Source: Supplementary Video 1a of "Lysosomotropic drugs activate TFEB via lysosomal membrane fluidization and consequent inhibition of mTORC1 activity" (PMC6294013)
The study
The authors work with human cancer cell lines and ask how lysosomotropic drugs (hydrophobic weak bases that build up in acidic lysosomes) affect the lysosome and the transcription factor TFEB, which controls lysosome production. One part of the work looks at calcium in the cytoplasm.

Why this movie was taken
It is the no-drug recording in a set of five calcium movies; others in the set have siramesine or chloroquine added, some after a calcium chelator. Live U2OS human osteosarcoma cells were loaded with Fluo-8-AM (3 µg/ml, 30 min), a cell-permeable dye that fluoresces more brightly when calcium rises, then washed and filmed on an InCell Analyzer fluorescence microscope. Single panel, greyscale, dye signal only. The printed clock runs from 00:00 to 15:00, taken as min:s. The legend says one image every 30 s, but the file has 46 frames, which would fit about 20 s per frame, so the interval is unsure. No scale bar is given.

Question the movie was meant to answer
Does the calcium dye signal in cells without drug change over 15 min, and if so, when and in which cells?

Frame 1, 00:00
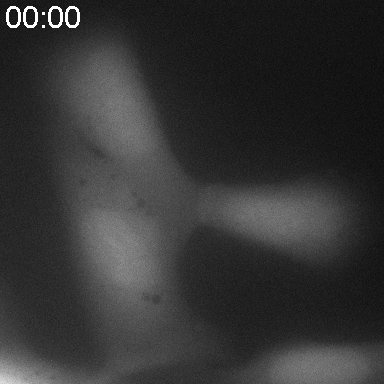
These U2OS cells are probably holding their cytosolic calcium at rest, the baseline against which the drug movies will be judged. In mammalian cells generally, pumps in the plasma membrane and ER keep free cytosolic calcium near 100 nM, thousands of times below the level outside. The ER and the acidic lysosomes store calcium and can release it through channels. Lysosomal release through TRPML1 can activate calcineurin, which dephosphorylates TFEB and lets it enter the nucleus, so a drug that disturbs lysosomes might signal this way. Here no drug is present, and the recording tests whether calcium moves spontaneously.

Esterases trap Fluo-8 inside the cells, and its signal is moderate and diffuse in a cluster of touching cells, with no local flash or wave front. Each cell has a broad brighter body, probably the nucleus and the thick cytoplasm around it, grading into dimmer, thinner extensions. Small dark spots beside these bodies are probably vesicles or droplets that exclude the dye; their identity is not shown. The cell cut off at the lower left is much brighter, but Fluo-8 is not ratiometric, so higher calcium, heavier loading or a rounded, thicker shape could each explain it. Only change over time will separate these.

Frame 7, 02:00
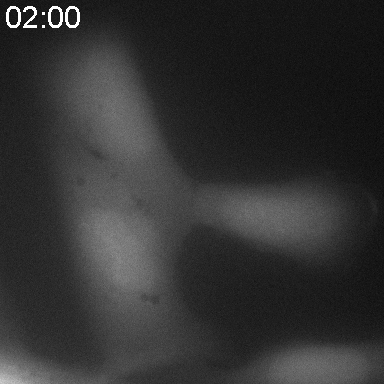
The U2OS cells keep their cytosolic calcium close to its starting level for these two minutes, as expected if pumps balance a slow leak from outside and from the stores. Fluo-8 shows no flash, wave or oscillation in any cell, and the touching cells pass no signal to one another. The clock advances 20 s per frame, so a transient lasting only a few seconds could be missed.

The signal drifts down in several cells together, without a sharp step: by about a tenth in the right-hand cell and in the one at the lower right, and by less in the elongated neighbour. Bleaching or dye loss probably explains this better than a coordinated fall in calcium, though Fluo-8 alone cannot prove it. The cell at the lower left stays brightest, which argues against a brief spike caught at the start; heavier loading, greater thickness or sustained high calcium remain possible.

The right-hand cell is active at its free end. A faint arc appears at that end's upper corner by about 00:40 and sweeps around to its outer margin by 02:00, without a calcium rise in the cell body. It is probably a membrane ruffle travelling along a thin lamellipodium too dim to see, which would make this end the cell's front.

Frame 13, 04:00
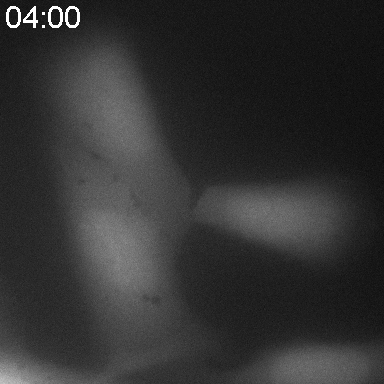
The right-hand cell begins to withdraw from its neighbour while cytosolic calcium stays near baseline in both. Their contact is continuous until about 03:00. A notch then appears at its upper edge by 03:20, and it widens into a dye-free wedge by 04:00, with the cells still meeting at the lower corner. The right-hand cell's blunt tip draws back while the neighbour's margin barely moves, so the junction is probably peeling open as the tip retracts. Actomyosin tension exceeding local adhesion could do this, though neither is labelled. The ruffle at the free end fades by about 03:20, just as the opposite end lets go.

In other migrating cells, calcium can promote contraction through myosin light chain kinase and adhesion release through calpain [PMC8158756]. Here Fluo-8 shows no flash. The right-hand cell's signal does stop falling at about 03:00 and is some 5% higher by 04:00, while the neighbour stays flat. A shortening, thickening body would produce that, so it is weak evidence for calcium, and a brief or edge-restricted signal could escape 20 s widefield sampling. The separating cells also keep their dye, which argues against membrane rupture. The lower-left cell remains brightest, without a spike.

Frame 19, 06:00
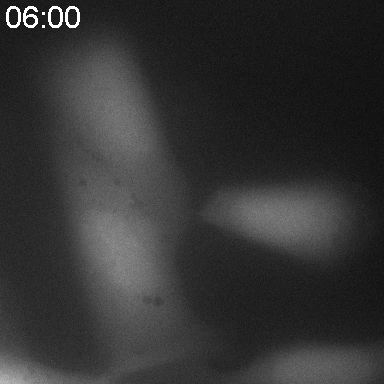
The right-hand cell keeps pulling away from its neighbour. Their last contact, at the lower corner, narrows to a point by about 05:00, and by 06:00 a dim gap separates the tip from the neighbour's margin. A thin tether could still span it, too faint to resolve in this blurred widefield signal. The tip tapers and recedes slowly, without a sudden recoil, while the cell's far end moves only slightly outward. So the cell is mainly shortening from this side, probably as adhesions there release gradually under actomyosin tension. New faint arcs line the far end from about 04:20, probably a second round of ruffling, which fits a cell with a retracting rear and an active front.

Fluo-8 shows no flash or wave in either cell as the contact is lost. The retracting cell's body brightens slowly, by about 8% in these two minutes, while its bright area shrinks by about a tenth. A shorter, thicker cell could therefore explain the gain without more calcium, though a small rise is not excluded. The neighbour's signal stays flat. Its dye-excluding spots look rounder but do not enlarge, so slight refocusing is likelier than vesicle swelling. The lower-left cell remains brightest and fades by only a few percent, making a transient spike there still less likely.

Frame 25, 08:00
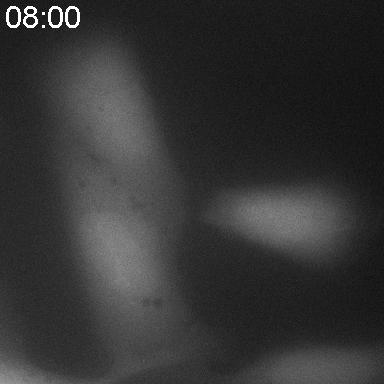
The right-hand cell has largely stopped withdrawing, and Fluo-8 shows no sustained jump or wave in it or its former neighbour. Its tapered tip recedes only a little beyond its 06:00 position, though it looks fainter and softer. Retraction has probably stalled because remaining adhesions or a thin unseen tether now balance contractile tension. Its body brightens by a further 5% or so, again with slight compaction, and several short arcs appear at its far end from about 07:20, suggesting more ruffling there. The neighbour's body signal stays flat and it sends no visible protrusion into the gap. A patch at its far margin brightens in the single image at 06:40 and is normal 20 s later; a local calcium event, a membrane fold or something floating past could each do this.

Two other cells dim. The one at the lower right has lost about a third of its starting signal, while the neighbour has hardly faded since 03:00, so uniform bleaching cannot be the cause; falling calcium, dye export or flattening could be. The lower-left cell now dims faster than before, and its bright zone seems to draw back toward the field edge, so withdrawal and true dimming cannot be separated. The dye-excluding spots shift only slightly, giving no evidence of vesicle swelling.

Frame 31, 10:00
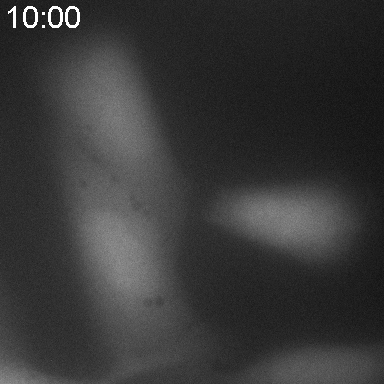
The U2OS cells still keep cytosolic calcium near baseline, with pumps probably matching leak. Fluo-8 shows no flash, wave or abrupt rise in any cell between 08:00 and 10:00. The elongated neighbour holds two bright bodies, which could be two touching cells or two nuclei in one, and neither body changes clearly relative to the other. This extends the quiet no-drug baseline, although events shorter than the 20 s sampling remain invisible. The cell-free background has begun to climb evenly across the field. Fluo-8 can leave cells through organic anion transporters and then fluoresce in the calcium-rich medium [PMC4078004], so dye export is a plausible cause, as is stray light.

The separated right-hand cell keeps its wedge shape and dye, and brightens by only a few percent above this background. Its tip draws in a little and its ruffling far end edges outward, both far more slowly than the retraction between 04:00 and 06:00, so the cell may be creeping away. At 10:00 its tip looks blunter and its whole body drops by roughly 5% in one image, more likely a focus change than a fall in calcium.

The lower-left cell dims a little further and then levels off after about 09:00, without a step. The lower-right cell has stopped dimming. The dye-excluding spots persist in the same regions, giving no sign of vesicle swelling.

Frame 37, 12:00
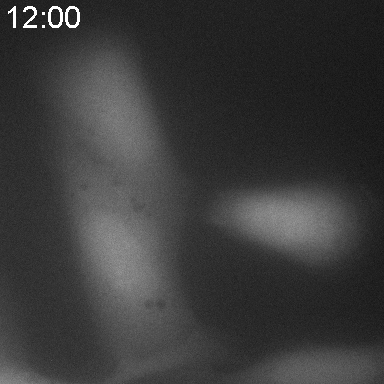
The U2OS cells remain in a quiet calcium state, consistent with pumps and leak staying in balance without drug. Fluo-8 shows no flash, wave or step in any cell from 10:00 to 12:00, so the no-drug record now covers 12 min at this sampling.

The separated right-hand cell brightens through its body by a further 5% or so above the background, making it about a third brighter than when its contact began to open. The climb is gradual and has no peak. Its bright area has shrunk by about a sixth since 04:00, so compaction could account for most of the gain, with a small calcium rise still possible. Its tip looks pointed and holds position, and the signal lost at 10:00 returns within 20 s, as expected of a brief focus shift. Remaining adhesions are probably holding the tip against contractile tension, and the gap to the neighbour stays open. A faint arc persists at its far end, so that margin is probably still ruffling.

The cell-free background keeps rising, and once it is subtracted the neighbour has not brightened. Its paired dye-excluding spots persist without enlargement; they turn slightly relative to each other as the cell shifts. The lower-left cell shows at most a little further dimming, again without a spike.

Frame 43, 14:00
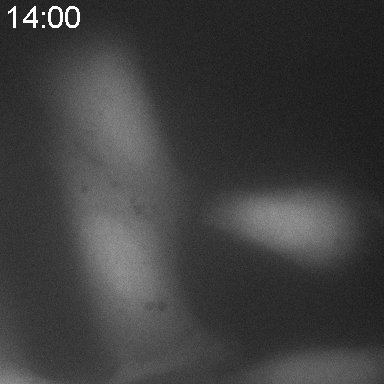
The U2OS cells hold their cytosolic calcium near baseline for another two minutes, extending the no-drug quiet period to 14 min at 20 s sampling. Fluo-8 shows no flash, wave or step in any cell, so pumps are probably still matching leak from outside and from the stores.

The slow brightening of the separated right-hand cell does not continue: its signal above the background levels off, as expected if it came mainly from compaction that is now complete. That makes a developing calcium rise less likely. The cell keeps its wedge shape and its gap to the neighbour, and its tip softens without clearly moving back, so the remaining adhesions probably still hold it. The arc beyond its free end shifts along that margin toward the outermost point, much as the first one did, so it is probably another ruffle.

The cell-free background rises again, equally near and far from cells, and this accounts for the apparent brightening of the neighbour. Dye export into the medium would fit, but stray light is not excluded. The lower-left cell shows no clear further dimming. The neighbour's dye-excluding spots stay small and in the same regions, giving no sign of vesicle swelling.

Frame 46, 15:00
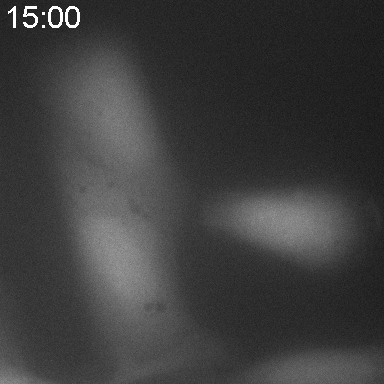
The U2OS cells finish the recording with cytosolic calcium still near baseline. Fluo-8 shows no wave or lasting step in the last minute. The neighbour's lower bright body is about 7% brighter in the single image at 14:40 and back near its former level 20 s later, without its upper body following; a small brief calcium rise or a focus flicker could each do this. The separated right-hand cell keeps its wedge shape and gap, and the arc at its free end remains, probably a ruffle. The neighbour's dye-excluding spots only blur and shift slightly.

Over 15 min without drug, then, no cell shows an abrupt, lasting calcium rise, even as one loses contact with its neighbour. The slow trends differ between cells. The right-hand cell brightens by about a quarter after 03:00 while becoming more compact, the lower-right cell loses about a third of its signal by 08:00, the neighbour is nearly flat above the background, and the lower-left cell's bright zone retreats past the field edge. Pumps balancing leak would explain the absence of large signals. However, only a few cells are in view, events shorter than 20 s could be missed, and no stimulus here tests the dye's responsiveness. A large, sustained rise in the drug movies would stand out against this baseline, but its source would need separate tests.

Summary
U2OS cells without drug probably hold cytosolic calcium near rest by matching leak from outside, ER and lysosomes with pumping; Fluo-8 reports the result, not the pumps or the source. From 00:00 to 15:00 no cell shows a wave, an oscillation or an abrupt, lasting rise. Meanwhile the right-hand cell loses its neighbour. A notch opens in their contact by 03:20, the last corner narrows by about 05:00, and a gap is present by 06:00. Its tip then nearly stalls, probably held by remaining adhesions, while faint arcs, probably membrane ruffles, recur at its opposite end. This fits a cell slowly pulling in its rear behind an active front. Both cells keep their dye, so neither seems to rupture.

The slow signal trends differ between cells. Above the background, the right-hand cell brightens by about a third between 03:00 and 12:00 and then levels off, while its bright area shrinks. The neighbour stays nearly flat after a small early fall. The lower-right cell loses about a third of its signal by 08:00. The lower-left cell's bright zone withdraws past the field edge. The cell-free background rises by more than half, evenly, mostly after 06:00.

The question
The dye signal changes slowly and unequally, so the movie answers partly. Compare 03:00, 08:00 and 12:00 for the right-hand cell, and 00:00 with 08:00 for the two cells at the lower edge. The opposite trends rule out uniform bleaching as the whole explanation, but shape, dye loss, focus and calcium cannot be separated with a non-ratiometric dye. Compaction could explain most of the right-hand cell's gain. Two one-image brightenings, at the neighbour's margin (06:40) and its lower body (14:40), are too brief to interpret. In the companion recordings, one siramesine-treated cell brightens abruptly at 13:20 and one chloroquine-treated cell brightens strongly by 15:00; nothing of that size happens here. The background also rises in those recordings, and a bright cell with siramesine also fades, so these slow changes alone do not report the drug. Few cells are visible, events shorter than 20 s could be missed, and no ionophore shows that the dye responds here.

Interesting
1. The right-hand cell detaches between about 03:20 and 06:00 without a calcium flash, though its signal starts a slow climb as the contact opens. The climb could be compaction, or a small calcium rise that supports contraction. The separation and climb are certain; the cause is not. A ratiometric calcium sensor plus a volume dye, with and without myosin II inhibition or BAPTA-AM, would separate these.

2. Two cells at the lower edge fade differently. The lower-right cell dims almost in place, so calcium, dye content or thickness probably changes. The lower-left cell's final signal profile matches its first one displaced toward the edge, by more than three times the drift of the scene, so withdrawal explains it well. Ratiometric Fura-2 imaging in a wider field would test both.

3. The cell-free background climbs. Fluo-8 can be exported by organic anion transporters and fluoresce outside [PMC4078004], so these cells may be losing dye, but stray light is possible. Repeating the recording with probenecid, or with EGTA in the medium, would test this.

